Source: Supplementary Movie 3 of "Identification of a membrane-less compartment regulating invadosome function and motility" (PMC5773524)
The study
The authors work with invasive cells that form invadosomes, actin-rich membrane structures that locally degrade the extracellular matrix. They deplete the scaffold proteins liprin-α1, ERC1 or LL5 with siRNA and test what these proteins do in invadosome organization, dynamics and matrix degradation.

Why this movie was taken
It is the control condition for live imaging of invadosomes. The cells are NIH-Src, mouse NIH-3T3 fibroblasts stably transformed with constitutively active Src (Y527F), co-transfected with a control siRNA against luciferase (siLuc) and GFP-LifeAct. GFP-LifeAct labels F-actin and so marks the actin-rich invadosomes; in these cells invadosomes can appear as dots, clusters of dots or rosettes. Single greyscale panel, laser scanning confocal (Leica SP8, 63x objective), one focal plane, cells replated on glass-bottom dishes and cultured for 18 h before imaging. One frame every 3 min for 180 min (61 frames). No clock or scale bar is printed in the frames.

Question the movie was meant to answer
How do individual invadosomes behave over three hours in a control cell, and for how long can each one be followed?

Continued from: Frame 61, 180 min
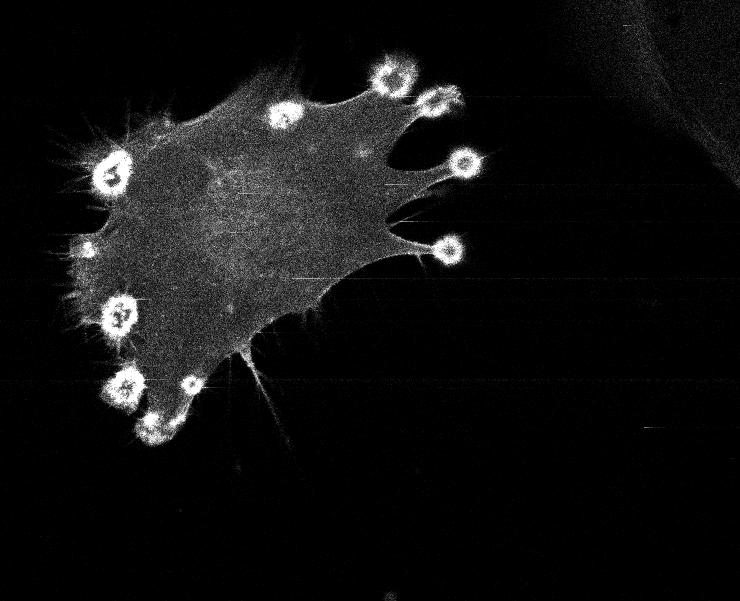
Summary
This fibroblast continually builds, remodels and dismantles invadosomes. From other work, active Src probably drives this through Tks5, cortactin and Arp2/3, while integrins hold the matrix. LifeAct shows two clear rings at 0 min and eight by 24 min; after that, assembly and loss stay roughly balanced, and many rings are still present at 180 min. Dots or clusters open into rings, which widen, then split, scatter, collapse or reopen. Neighbouring sites do this out of step, suggesting local control. Some rosettes split (144 to 147 min), as in other Src-transformed 3T3 cells, where fission probably depends on myosin II (PMC5765046), and nearby structures sometimes appear to merge (126 to 132 min). The tail retracts between 51 and 54 min, probably under actomyosin tension. The margin then arches inward between rosette-bearing corners, leaving small rings at the tips of thin necks by 180 min. Matrix is unlabelled, so degradation by these structures is not shown.

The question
The movie answers this partly. Individual invadosomes change form within 3 to 6 min, and some large ones fall apart between frames (117 to 120). Others can be followed far longer: the lower-right ring for about 36 min (15 to 51), the right-hand rosette for about 48 (39 to 87), the tail-base rosette for about 57 (42 to 99) and a bottom ring for about 27 (105 to 132). A second ring forms beside the tail-base corner by 105 and its actin is continuous to 180, at least 75 min, but it stretches and frays at 120 to 135; as a rounded single ring it lasts at least 39. Long-lived structures include both compact and strongly reshaped ones, so small size does not predict persistence; small spots are the ones most often lost, about a third between successive frames. In comparable SrcY527F 3T3 cells, newly assembled rosettes had a median lifespan of 204 min (PMC5765046), longer than this recording, so the lifetimes here depend on whether a collapse and reopening counts as one rosette. The 3 min interval could hide replacement. One cell gives a range rather than a reliable mean, and no comparison with the depleted cells.

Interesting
Failed sites can rebuild: the left corner has a rosette at 108 to 117 min, none from 120, and a new one by 138. Residual adhesions or scaffolds may mark such sites. Confidence is low, because the edge is crowded: about three quarters of new structures (16 of 21) arose where a rosette had been 9 to 30 min earlier, against 62% expected for random free edge. Test by co-imaging paxillin, Tks5 and liprin-α1 or ERC1 in more cells.

Some sites alternate between wide and compact in successive frames (51 to 63, 90 to 102, 159 to 168). This is not evidence of a rhythm: size reversals were no more frequent than in a random series, and a 6 min period is only two frames. Rapid widening and collapse is nevertheless real, and may reflect actin assembly overshooting before contraction or disassembly catches up. Test with 5 to 10 s imaging and acute Arp2/3 or ROCK inhibition.

Small rings cap thin necks, perhaps as anchors under tension. The tail-base ring creeps inward by roughly its own diameter from 117 to 180 min, so any anchor slips. The corner also held while rosette-free at 102 min, and the process above it stayed extended while its rosette shrank to a spot and rebuilt (159 to 168), so other adhesions probably share the load. Confidence is low. Test with traction-force microscopy and neck laser cutting.

